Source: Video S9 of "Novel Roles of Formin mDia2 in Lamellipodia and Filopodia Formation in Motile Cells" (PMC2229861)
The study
The authors ask what the formin mDia2, a protein that nucleates actin filaments and binds their growing ends, does at the leading edge of motile cells. They deplete it or express an always-active form, then use light and electron microscopy.

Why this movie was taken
It is a close-up of a small stretch of edge of a live B16F1 mouse melanoma cell expressing GFP-ΔGBD-mDia2, a constitutively active mutant lacking the GTPase-binding domain and part of an inhibitory domain. The cell was later extracted and prepared for electron microscopy, so that its live history could be matched to its actin structure. Two views of the same region are shown side by side (the caption says top and bottom): left, phase contrast with GFP overlaid in red; right, GFP fluorescence alone in white. GFP reports where the mutant protein is, not actin itself. There are 10 frames, with no clock or scale bar; cells in this analysis were filmed live for 90–120 s, and the frame interval is not stated.

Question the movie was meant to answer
How is the active mDia2 distributed along the cell edge over time, and how does this relate to the shape of the edge?

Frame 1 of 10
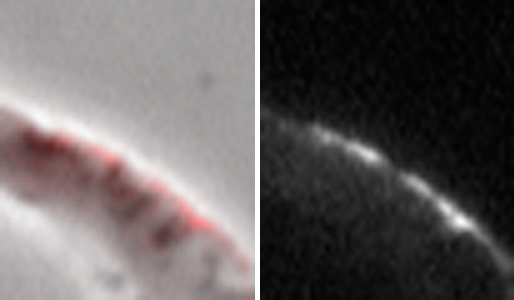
The advancing edge of a melanoma cell is driven by actin filaments whose barbed ends face the plasma membrane and grow by adding monomers there. In lamellipodia, the Arp2/3 complex normally branches new filaments while capping protein stops old ones. Formins such as mDia2 work differently: a dimer nucleates an unbranched filament, then stays on its barbed end, shielding it from capping as it elongates. Normally mDia2 folds into an inhibited state until a Rho-family GTPase opens it. This mutant lacks that control, so the movie tests where unrestrained mDia2 gathers and whether its presence goes with protrusion of the edge.

Here the active mDia2 is already concentrated in a thin line along the smoothly convex cell margin, with only weak, diffuse signal behind it, probably a soluble pool. The line is uneven: brighter stretches alternate with a dim gap, and one short segment is strongest, so formin is not evenly distributed along the membrane. Behind the edge, phase contrast shows a dense band with darker ribs running inward, possibly actin bundles or small folds. The GFP does not report actin, so filament arrangement is unknown here, and one frame cannot show whether the edge is advancing.

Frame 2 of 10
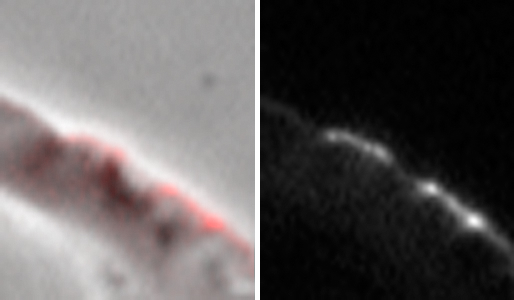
Active mDia2 is gathering into clusters while the margin loses its smooth curve and becomes scalloped. Two shallow bulges now carry most of the edge-bound formin, and the shallow dip between them coincides with the dim gap. The lower stretch has resolved into two bright foci joined by a weaker line, and it lies slightly further out than before, while the gap has moved little. This uneven advance fits mDia2-bound barbed ends pushing the membrane locally, but with two frames the formin could equally be collecting where the edge already advances.

The foci may form as neighbouring formin-bearing filament ends slide together and merge; in other work, such convergence precedes filopodial bundles, though no filopodium is visible here. New recruitment could also brighten a spot. The upper stretch and the diffuse interior signal look weaker, but bleaching or display scaling could contribute, so they do not prove that mDia2 left.

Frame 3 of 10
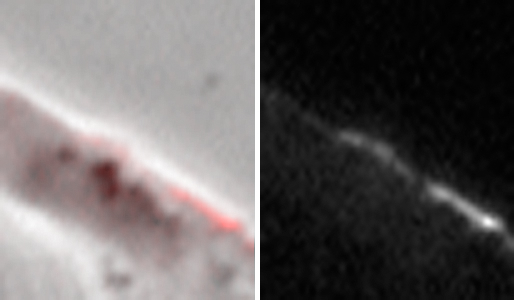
Active mDia2 is being redistributed along the membrane, and the edge is straightening. The two foci in the lower stretch have not converged. The inner one has dimmed and spread, leaving a nearly continuous bar with one bright end, which weakens my suggestion that neighbouring filament ends were merging there. The bar's bright end has also shifted, mostly along the margin and slightly outward. Formin-bearing barbed ends may slide sideways as obliquely oriented filaments elongate against the membrane, although release at one place and binding at another would look similar.

The upper stretch has faded far more than the lower one, so uniform bleaching or scaling cannot explain it, and local loss of mDia2 is likely. That bulge has hardly advanced, while the formin-poor margin beyond it, away from the bright bar, has moved outward and flattened the scallop. Strong mDia2 enrichment is therefore not required for every local advance; Arp2/3-driven branching probably contributes there.

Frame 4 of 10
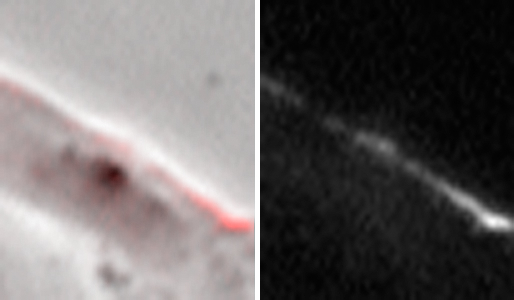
Active mDia2 now lines almost the whole margin, and protrusion is strongest where the formin line is extending rather than where it was brightest. The brightest focus has hardly moved, but the edge just beyond it has swung outward and now carries intense signal. The focus therefore sits in a shallow concave kink. At the opposite end of this stretch, the formin-poor margin that advanced earlier has moved out again and gained a faint mDia2 line, so new binding or nucleation probably accompanies protrusion there, though which comes first is unclear.

Between them, weak mDia2 now spans most of the former gap, and the dip there has pushed out, straightening the edge. Within the bright bar, signal has thinned at the inner end and shifted toward the focus. This makes convergence of formin-bearing filament ends somewhat more plausible than I allowed last time, although release and rebinding could look the same. No filopodium has formed.

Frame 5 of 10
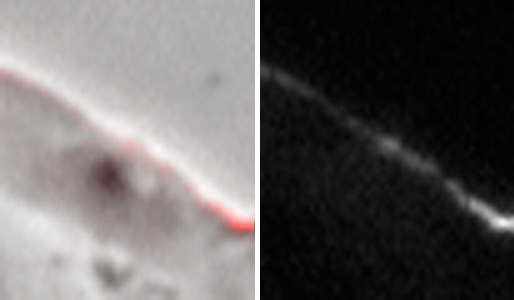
Active mDia2 is drifting along the membrane while the cell protrudes most where formin is sparse. The formin-poor upper margin has advanced furthest, and its patchy mDia2 has become a thin, nearly continuous line. The brightest focus has gained almost no ground outward, but both it and the kink it occupies have shifted along the margin.

The dimmer mid-edge patch has moved the same way by a similar distance, while the dense material behind the edge has not followed. Such shared drift is expected if formin-capped barbed ends slide sideways as oblique filaments elongate, though release and rebinding remain possible. The patch and focus have not come closer, so convergence, if it occurs, is confined to the bar. The bar has shortened toward its focus and left a dim break beside a small bulge, making the edge uneven again.

mDia2 abundance therefore does not predict local speed over this interval. Filament orientation, membrane load or Arp2/3 branching may also matter.

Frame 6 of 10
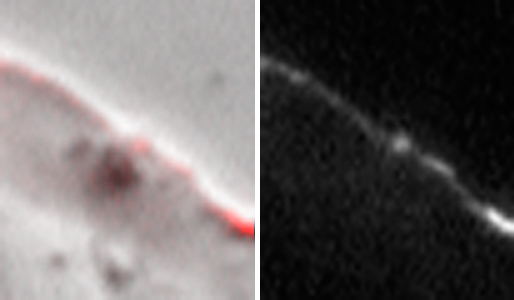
Active mDia2 is breaking into more discrete clusters as they keep drifting along the membrane. The mid-edge patch has split into a compact round focus and a short bar, separated by a dim gap, so formin both condenses and disperses over short distances. The former focus and its kink have moved on in the same direction and are partly leaving the field.

The dense mass behind the edge, which did not follow before, has now shifted about as far as the round focus above it. They may be parts of one coupled actin structure, such as an oblique bundle or fold, rather than formin-capped ends sliding independently, though continuity between them is unresolved. A smaller density nearby, blurred in the last frame, has sharpened again, so these densities come and go within the sheet.

The formin-poor upper margin has again advanced, bulging outward and gaining a small mDia2 spot. The edge beside the short bar has also moved out, while the focus sits in a shallow notch. Protrusion thus continues both with and without strong mDia2. No filopodium is visible.

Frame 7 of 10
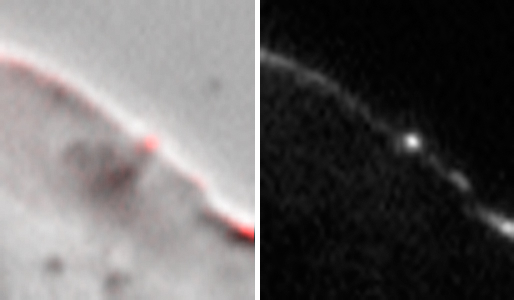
Active mDia2 is condensing into one compact cluster at the mid-edge, and dense material is beginning to line up behind it. The round focus has tightened and brightened sharply while the cluster leaving the field dimmed, so a display change alone cannot explain it. Formin-bearing barbed ends probably converged here or more mDia2 was recruited; the fainter line beside the focus is compatible with the first but does not prove it.

The clusters now move differently. The short bar has shortened and slid well along the margin, away from the focus, with a smaller outward step, whereas the focus has moved mainly outward with the edge and no longer sits in a notch. This would fit filaments at different angles to the membrane, oblique beneath the bar and steeper beneath the focus. The dense mass has dispersed, but a short dense strand now extends from it to just beneath the focus. This strengthens my suggestion that they are coupled, perhaps as filaments gathering into a bundle, though GFP does not report actin.

The upper margin has made its largest advance so far as its mDia2 spot smoothed into a weak line, so clustering is not required for protrusion there.

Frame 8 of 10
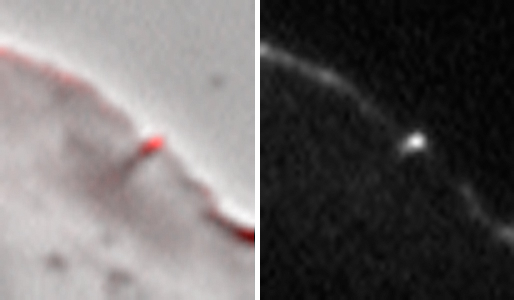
Active mDia2 now appears to cap a bundle-like structure, perhaps a nascent microspike or early filopodium. The compact focus has lengthened inward, and the strand behind it has sharpened into a narrow dense rod that runs back to the diffuse mass. The rod is probably bundled actin, with the focus at its barbed-end tip, although a narrow membrane fold could look similar and GFP does not report actin. The inward tail of mDia2 suggests that some formin-bearing ends lie behind the tip, or that some formin is being carried rearward.

The focus has scarcely moved outward, so bundling is more evident than elongation. The upper margin has advanced again with a weak but continuous mDia2 line, forming a shoulder and leaving a notch beside the focus. On the other side, the faint connecting line has nearly vanished. The short bar has dimmed while sliding farther from the focus, which argues against its merging there; its mDia2 more likely dissociated or spread. The intense cluster at the far margin has also faded strongly, although the dense streak beneath it remains, so formin can leave while dense material persists.

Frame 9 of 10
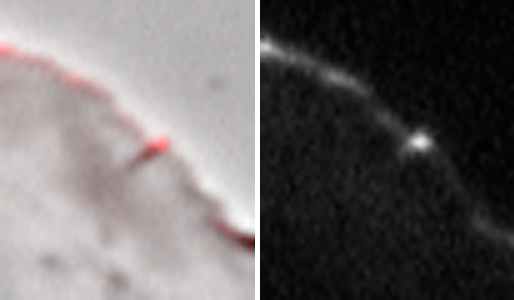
Active mDia2 still caps the rod, but the surrounding lamellipodium is catching up with it rather than the rod growing out as a filopodium. The focus has advanced only slightly, while the nearby margin on both sides has pushed outward, most of all in the notch, which has largely filled. This fits a microspike embedded in the sheet; in B16-F1 cells microspikes mostly do not extend beyond the membrane, unlike filopodia (PMC10047565). Its filaments may elongate slowly, or polymerisation may be largely offset by rearward flow; neither is measured here. The dense rod remains beneath the focus and the weak inward mDia2 tail persists, supporting a bundle more than a brief fold, though without an actin label this stays provisional.

Along the upper margin, mDia2 has brightened relative to the focus, so local recruitment or nucleation is likely. One patch there has moved outward and along the edge toward the focus, and a dim mDia2 line now nearly joins them. On the other side, a faint line has reappeared between the focus and the remnant of the bar, which lies farther away again, so the bar is still not feeding the focus.

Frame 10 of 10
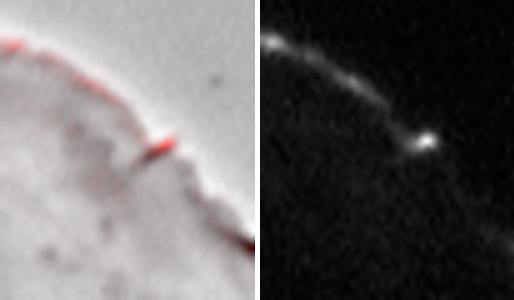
Active mDia2 now caps a short protrusion: the rod has begun to push past the adjoining margin, so the sheet did not simply overtake it. The focus has moved slightly outward and lengthened along the rod, giving an elongated cap. This fits formin-bearing barbed ends elongating together inside a bundle, with some staggered behind the tip. It resembles a nascent filopodium, although it remains short.

Beside it, most of the upper shoulder has nearly stalled, and only its flank nearest the rod has filled out, by about as much as the tip advanced. The margin immediately beside the rod has not kept pace, reopening a notch. Along the shoulder mDia2 has nevertheless strengthened into patches, so more formin does not bring faster advance there. A dim mDia2 line follows the notch to the rod's inner end, perhaps where more filaments join the bundle, but no transfer is resolved. On the other side, the sheet has bulged outward farther along although mDia2 has nearly disappeared.

Across the movie, active mDia2 accompanies both broad protrusion and bundling, but its abundance does not set local speed. The matched electron microscopy must show the actin.

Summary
Actin filaments growing against the membrane push this melanoma cell's edge forward. Active mDia2 should nucleate filaments and stay on their barbed ends, protecting them from capping. With no clock, I give times as frame numbers.

In frame 1, mDia2 lines a smooth convex margin as a thin, uneven line. In frames 2–5, the margin becomes scalloped, straightens and kinks, while mDia2 patches dim, brighten and drift along the membrane. The flank that began formin-poor advances most, with its largest step in frame 7, and gradually strengthens a weak mDia2 line. In frame 6, a round focus separates from a short bar at mid-edge. In frame 7 it tightens and brightens as a dense strand forms behind it, and by frame 8 it caps a dense rod, probably an actin bundle. The sheet nearly catches up in frame 9, but in frame 10 the rod projects slightly beyond the adjoining margin, resembling a nascent filopodium.

Lateral drift fits formin-capped filaments elongating obliquely, and the focus fits their ends gathering. The view itself shifts, but this explains only about a fifth of the drift of the brightest patch (frames 1–5). Release and rebinding, or new recruitment, could look similar. Videos S5 and S8 of the same study also show mDia2 lines condensing into foci, so this sequence is not unique to this cell.

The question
The movie answers this partly. Most active mDia2 stays at the extreme edge throughout, but changes from an uneven line (frame 1) to a compact focus plus a weaker line along one flank (frames 8–10), while the other flank loses nearly all of it. Smooth, broadly protruding margin carries the line, whereas the small projection carries the focus at its tip (frame 10). Abundance does not predict local advance: the formin-poor flank moved furthest (frames 3–7), the shoulder slowed as its mDia2 strengthened, and the edge beyond the focus bulged with little mDia2 (frame 10). Brightness is best compared within a frame, because frames appear to be scaled separately. The movie shows association, not cause. GFP does not report actin, and one short region without a control cannot show what the mutant changes; electron microscopy must supply filament arrangement.

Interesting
1. Protrusion preceded stronger mDia2 accumulation on the advancing flank (frames 3–10). Another nucleator, perhaps Arp2/3, may start the advance and supply ends that mDia2 later occupies. Confidence is low to moderate, since the faint mDia2 already there could suffice. Test: two-colour imaging with an Arp2/3 marker, with and without the inhibitor CK-666.

2. At the margin far from the rod, mDia2 was intense in frame 6 but had faded strongly by frame 8, while a dense streak visible from frame 7 persisted to frame 10. Formin may leave an assembled bundle, or the streak may be a fold. Confidence is low, because it lies at the field's border and drifts. Test: image actin and a membrane marker together, and check for a bundle by electron microscopy.

3. The dense, ribbed band behind the edge (frame 1) became diffuse as the flank advanced, and the strand and rod extended back toward its remnant (frames 7–8). Older actin may be dispersing or being reorganised into the bundle, or the sheet may simply be thinning. Confidence is low. Test: speckle imaging of actin, or photoactivation within the band.

